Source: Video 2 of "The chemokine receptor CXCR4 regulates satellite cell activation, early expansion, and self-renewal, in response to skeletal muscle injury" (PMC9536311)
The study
The authors delete Cxcr4 in mouse satellite cells, the stem cells of skeletal muscle, and study the cells in muscle and in culture.

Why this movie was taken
It appears to belong to the live-imaging experiment on freshly isolated satellite cells. Pax7-ZsGreen cells were sorted from Cxcr4 FL/FL mice with or without Ubc-creERT2, plated on gelatin-coated glass in growth medium, and given 4-hydroxytamoxifen at plating, which deletes Cxcr4 only in cells carrying cre. The file has no descriptive caption and the frames carry no genotype label, so it is unsure whether these are control or Cxcr4-deleted cells. Single panel, grey phase contrast, 20X objective, no fluorescence shown. Images every 10 min; the printed clock (apparently h:min) runs from 00:00 to 36:10. Imaging is stated to start 18 h after plating and end at 52 h, slightly shorter than the clock. No scale bar.

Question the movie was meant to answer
How do individual satellite cells of this genotype behave over time in culture, including any movement, shape change or division?

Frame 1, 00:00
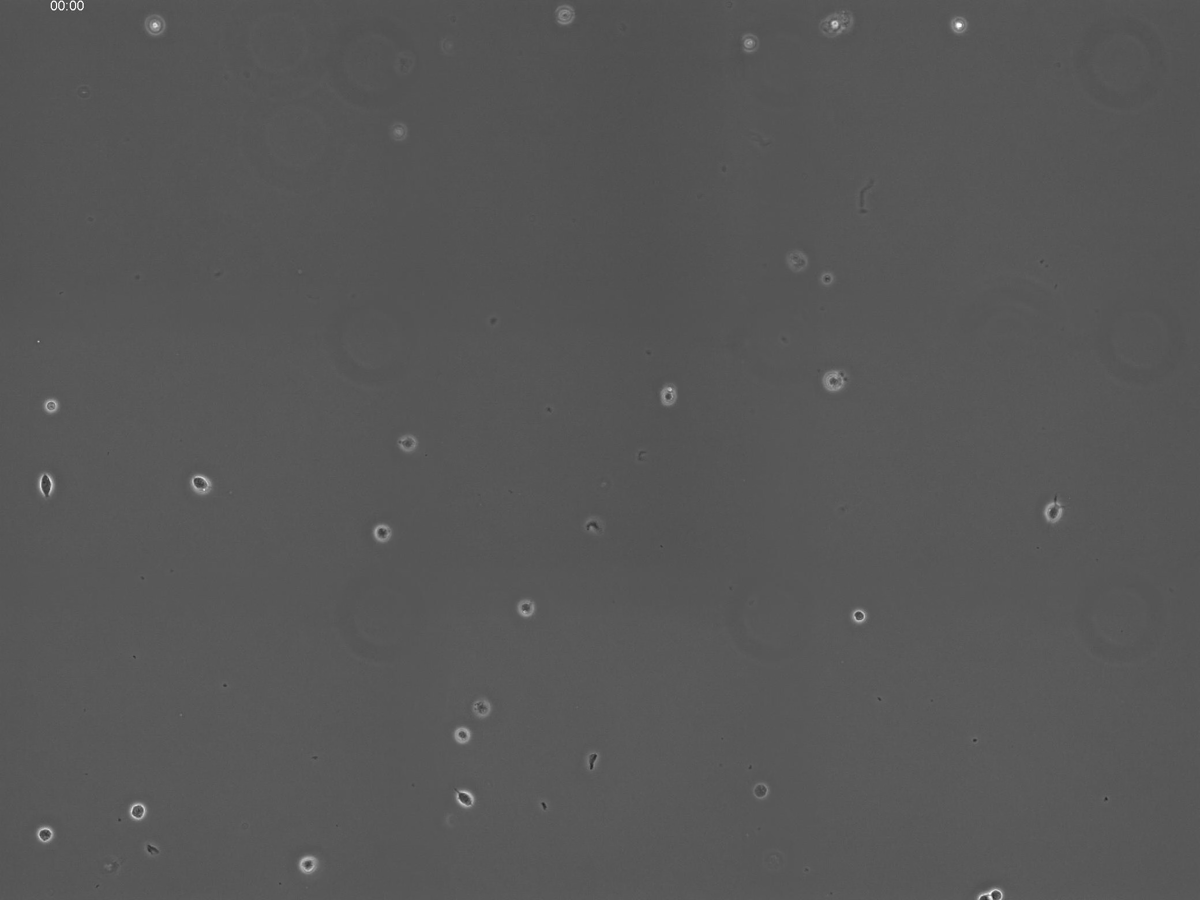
These are satellite cells, the Pax7-expressing stem cells that normally lie quiescent between a muscle fibre and its basal lamina. Sorting strips away that niche and begins activation: in other work, isolated cells enlarge, re-enter the cell cycle, switch on MyoD and usually need well over a day to reach first division, after which cycles shorten. CXCR4, the Gi-coupled receptor for CXCL12, can steer migration and support survival in many cell types, so the experiment asks how these cells behave when it is deleted or kept. This file does not say which, and even in cre-carrying cells, receptor protein made before recombination could persist for a while.

About 18 h after plating, most cells are still small, round and well separated, with the bright phase halo of cells that have barely spread, as expected early in activation. A few are further along: one is already a spindle with two pointed ends, others are oval, and at least one extends a thin process, so adhesion to gelatin and cytoskeletal polarisation are starting asynchronously. Two round cells at the lower field edge already touch, whether as sisters or by contact. Some faint or shrunken bodies are probably dead or loosely settled cells or sorting debris. Movement and division cannot be judged from one frame, but the sparse plating should make individual cells and their daughters traceable.

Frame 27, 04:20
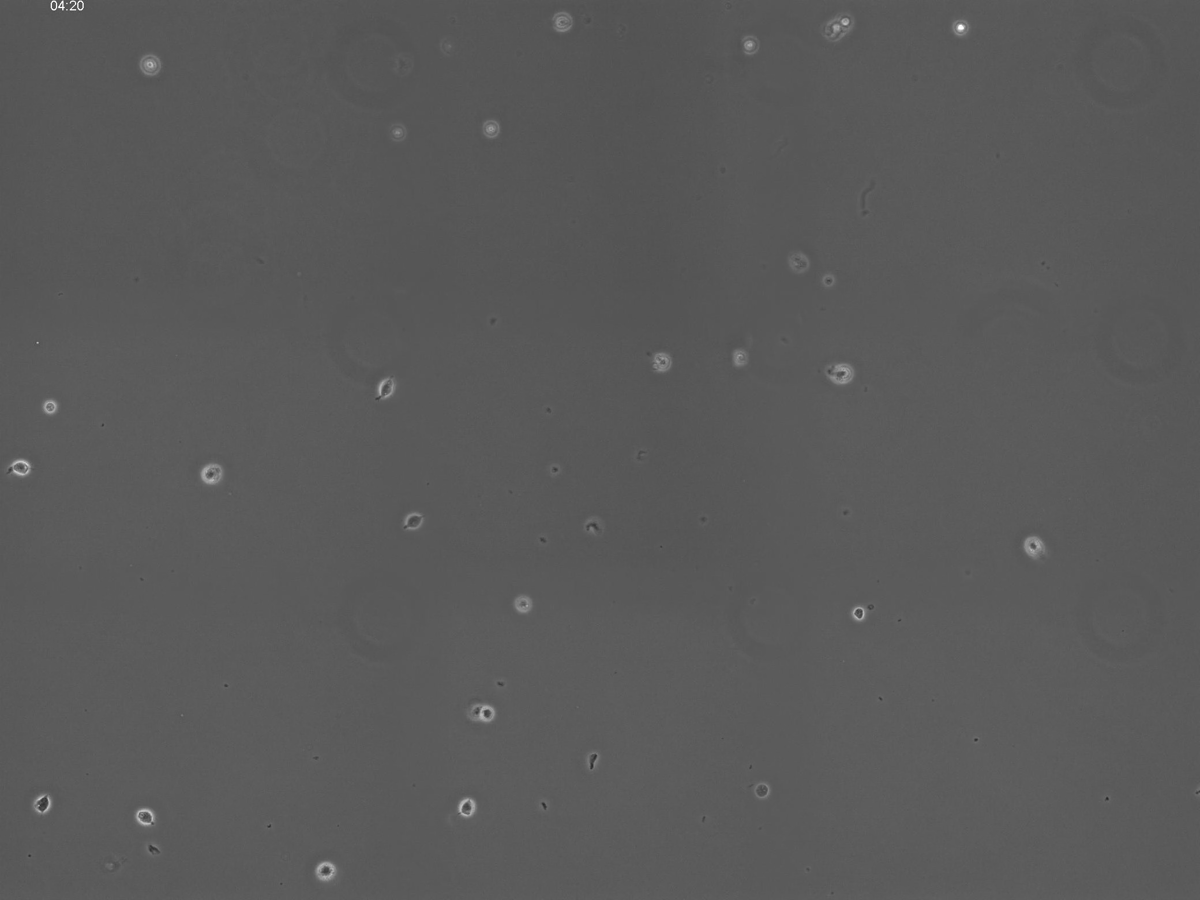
The satellite cells have begun crawling, but none visibly divides. At about 22 h after plating, that fits cells still in their long first cycle. Movement is intermittent and coupled to shape. One round cell left of centre stretches into a spindle by about 2 h, shortens, then elongates again, ending a few cell diameters away, while debris and several round cells stay put, so this is not field drift. The spindle near the left edge rounds up and moves outward, and the cell with the thin process retracts it before relocating. Brief protrusion and adhesion followed by actomyosin contraction probably drive these cycles. The earlier note treated the spindle as further along; elongation here is reversible, so shape alone does not mark activation stage.

The tight pair in the lower half is not a division: one cell travels to a nearly stationary, fainter neighbour and contacts it. Two additional cells come into view in the upper half, probably suspended or loosely attached cells settling into focus rather than daughters.

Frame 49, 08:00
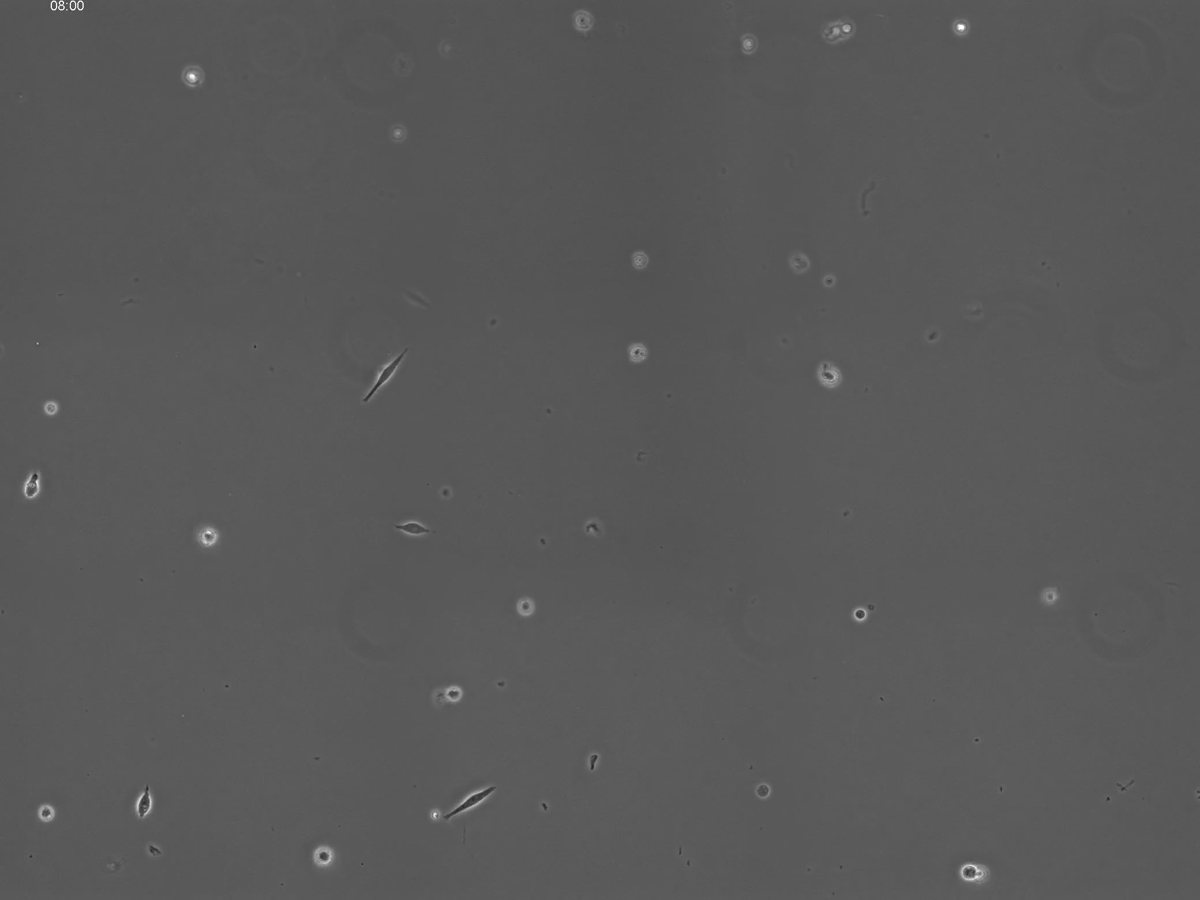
The satellite cells now split into two behaviours: some spread and elongate, while others travel without visibly elongating. The spindle left of centre stretches several-fold by 05:00 and then largely keeps its length and place, and a lower cell follows from about 05:30. Two neighbours round up before extending thin bipolar processes. Sustained elongation suggests maturing adhesions and cytoskeletal polarity as activation proceeds, though it does not prove lineage progression.

The farthest traveller, an upper cell, crosses roughly ten of its own diameters while staying round. This revises the earlier coupling of movement to elongation. Weakly adhesive, bleb-driven crawling, reported for satellite cells on fibres, is one possibility; passive drift seems less likely because nearby round cells stay put.

No division is seen. A touching doublet crosses in from the lower edge at 06:40. It is probably the one that lay there at the start and had left the field by about 02:00, so its cells were already together when imaging began. The earlier pair moves together, so its fainter partner is not fixed. Another round cell right of centre fades and disappears, through detachment or death.

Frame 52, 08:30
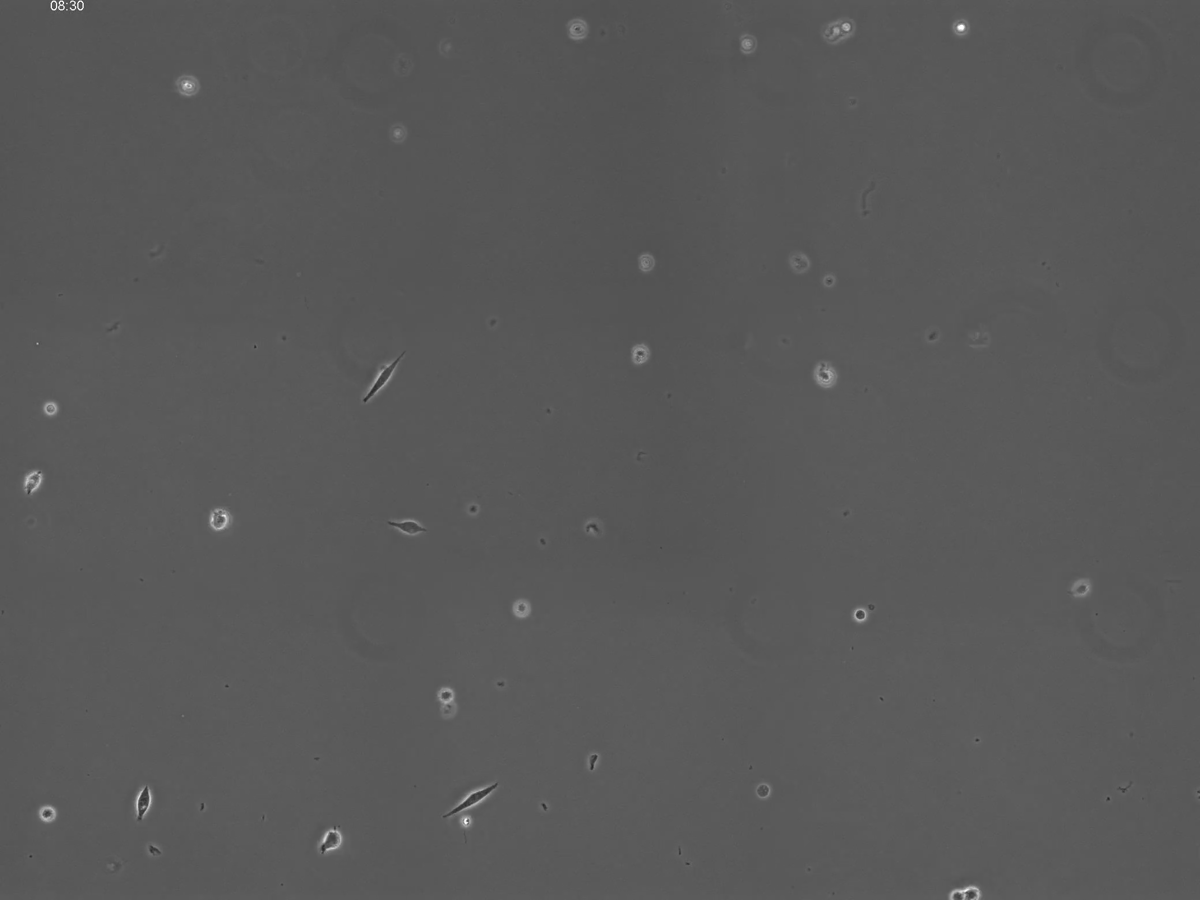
The satellite cells are remodelling their shape within minutes, which points to reorganisation of existing adhesions and actomyosin rather than a change in cell identity. The short spindle left of centre pulls in both ends by 08:10 and regrows them along nearly the same axis by 08:20, so its polarity probably outlasts the contraction. This qualifies my last note: elongation in this cell is not sustained, though the two longest spindles do hold their shape. A round cell near the right edge moves off, becomes a spindle at 08:20 and is round again at 08:30, about one diameter onward. Extension followed by recoil can therefore carry a cell, and 10-minute sampling may hide such cycles in travellers that seemed always round.

Both touching pairs swivel while staying together, and the lower one reaches the field edge. Mutual adhesion plus uneven traction could explain this, although passive tumbling is possible for that loosely attached doublet. No division is visible.

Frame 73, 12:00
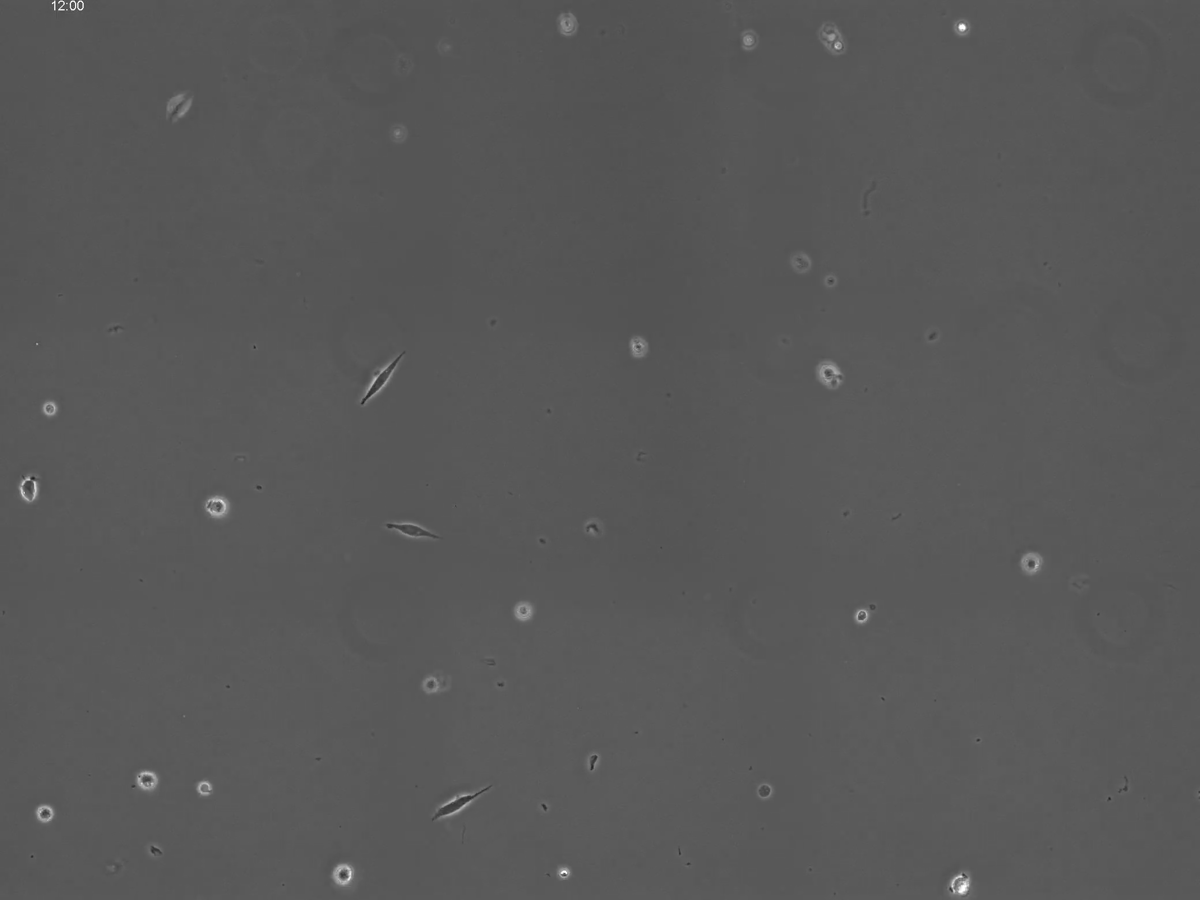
At about 30 h after plating, the satellite cells are still remodelling without dividing. The small bipolar cell at lower left draws in both tips by about 10:20 and is still one compact cell at 12:00. Rounding for that long without cleavage suggests contraction and weakened adhesion rather than mitosis. The small cell now beside it is not a daughter: it came in from the left edge at about 08:50 and passed by. The upper-left cell, round until 11:40, has flattened into an elongated shape by 12:00, while the longest spindles keep their places, probably through mature adhesions at both ends. The right-edge cell becomes a short spindle at 11:10–11:30 and is round again by 12:00.

The incoming cell stays round, and a faint cell on the far side of the field moves in nearly parallel steps. Shared motion at that distance favours loosely attached cells drifting or rolling in slow medium flow, so I was too quick to discount passive transport of round travellers. The lower pair stays together while its faint partner swings from below to the opposite side, consistent with persistent cell–cell adhesion. The doublet at the lower edge leaves and returns; from about 10:50 one of its cells begins to spread and carries the smaller one on top.

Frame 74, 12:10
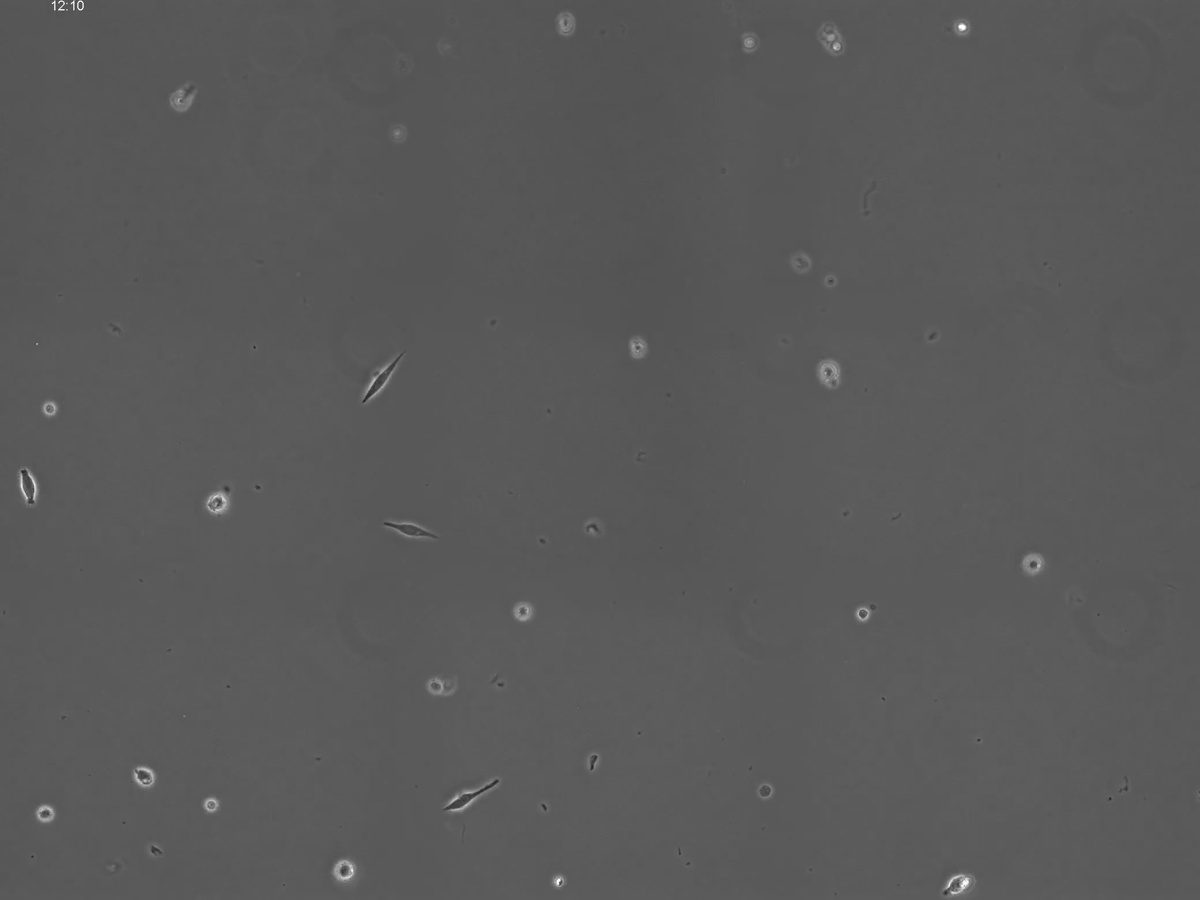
The attached satellite cells are again switching between contraction and spreading, and none divides. The cell at the left edge draws out within ten minutes from a compact body into a short spindle with two blunt tips. The upper-left cell does the opposite, pulling its flattened body back toward a rounded shape. The cell that withdrew both tips earlier is now angular and still single, which further weakens mitosis as the reason it rounded.

The lower long spindle advances along its axis, its rear tip moving in slightly more than its front tip moves out. That is probably actomyosin-driven rear release coupled to front adhesion, so I was wrong to treat all long spindles as anchored in place.

The small round cell at lower left, a faint cell across the field and a debris fragment all shift in roughly the same direction while attached cells do not follow, strengthening the case for slow flow carrying loose material.

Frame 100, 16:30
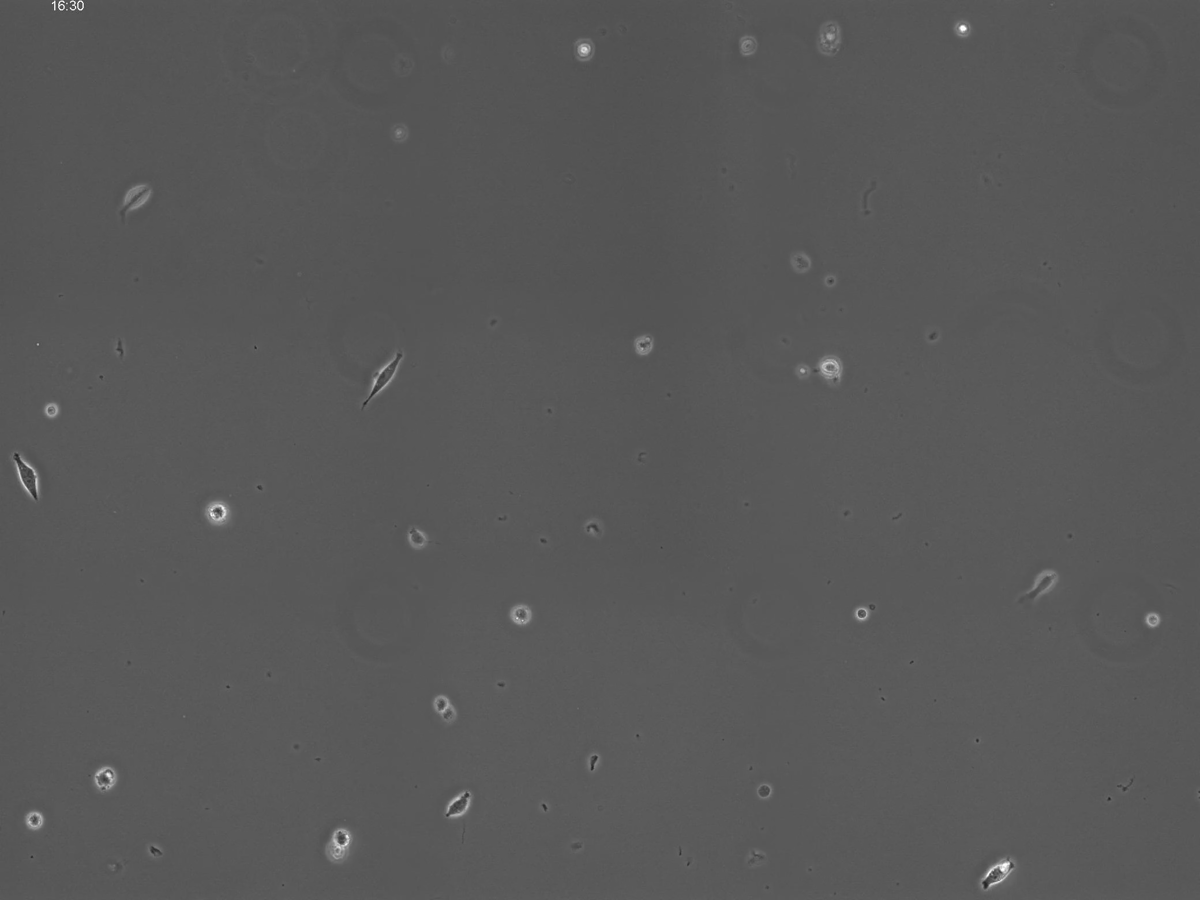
At about 34 h after plating, the satellite cells are still cycling between adhesion and contraction, and one is probably dividing. The bottom-left cell elongates briefly around 14:00–14:20 and is smooth and round at 15:00–15:20. From about 15:50 a second, out-of-focus body sits partly over it, and by 16:30 the two touch side by side. A cleavage that left one daughter stacked on the other would explain this; on cultured fibres, satellite cells often divide vertically and the doublet then tips over (PMC3157006). A neighbour settling on top could look the same, so two separating daughters are needed to confirm it.

The cell near the right edge goes from round to a long spindle between 13:40 and 14:20, then becomes forked and recoils to a short, tailed body, probably by competing protrusions and rear release. The central and lower spindles withdraw into single rounded cells, and the lower one re-extends at a new angle, so polarity can be reset. The upper-left cell covers several body lengths through repeated stretching and shortening.

A tiny loose body comes into focus above the right-of-centre cell from 15:10 and moves down to touch it by 16:00, so it arrives from elsewhere. Small loose bodies now travel in different directions, so my uniform flow explanation was too simple.

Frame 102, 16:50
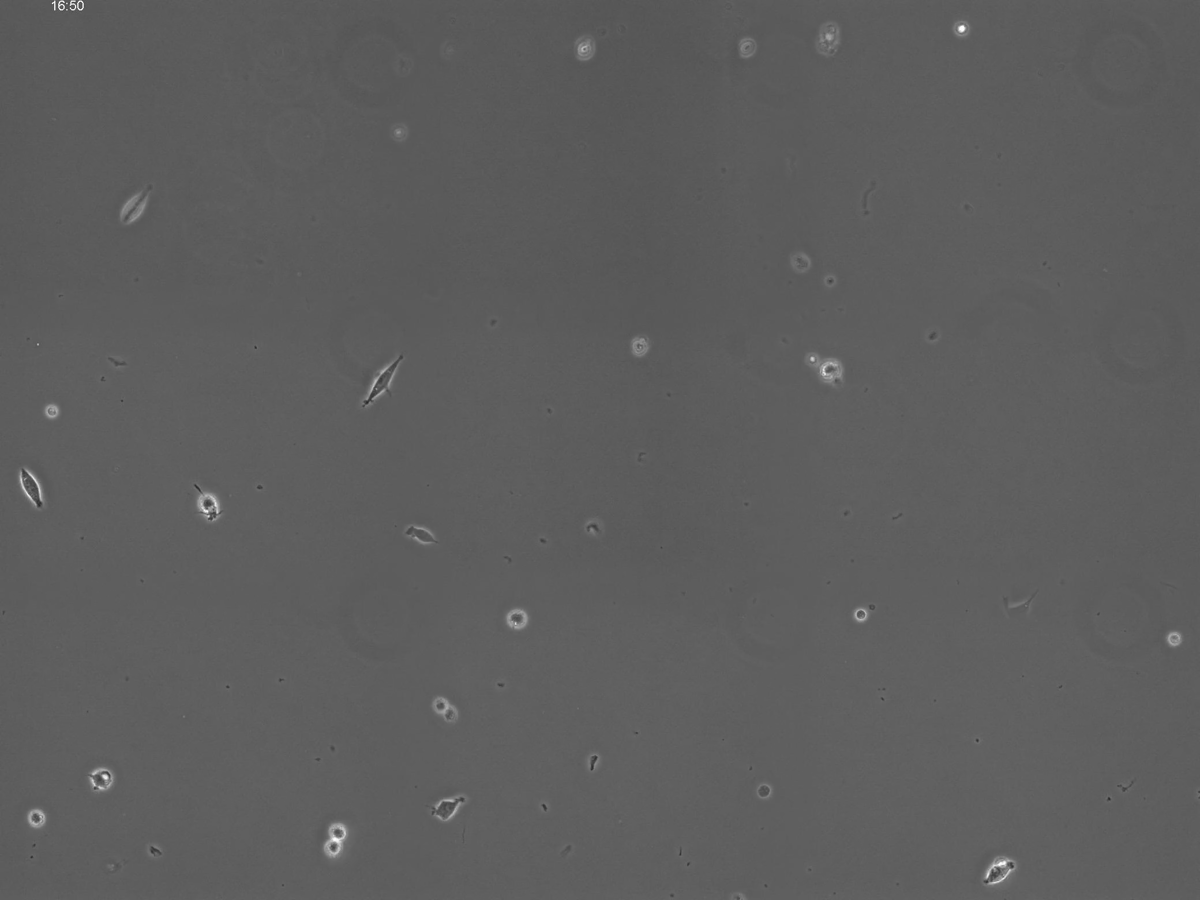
The bottom-left satellite cell has probably divided, the first good candidate so far, at about 34 to 35 h after plating. Its two overlapping bodies come level as two similarly sized, bright, round cells by 16:40 and remain so at 16:50. That equality favours a cleavage furrow over a bleb, and rounded daughters are expected before they re-spread. They still touch, so separation is needed to exclude an overlapping neighbour.

Elsewhere, adhesion is resuming after contraction. The central-left round cell puts out thin processes on opposite sides, and a small cell to its right changes from compact to bipolar. The forked cell near the right edge thins into a faint, pointed sheet, probably by spreading flat. In the upper-left cell, the bulk moves toward its former tail end and a new tail points the other way, so that process was probably leading.

The right-of-centre cell stretches to meet the tiny loose body at 16:40 and recoils by 16:50, with the body still close beside it. That suggests transient contact with adherent debris or a small settled cell.

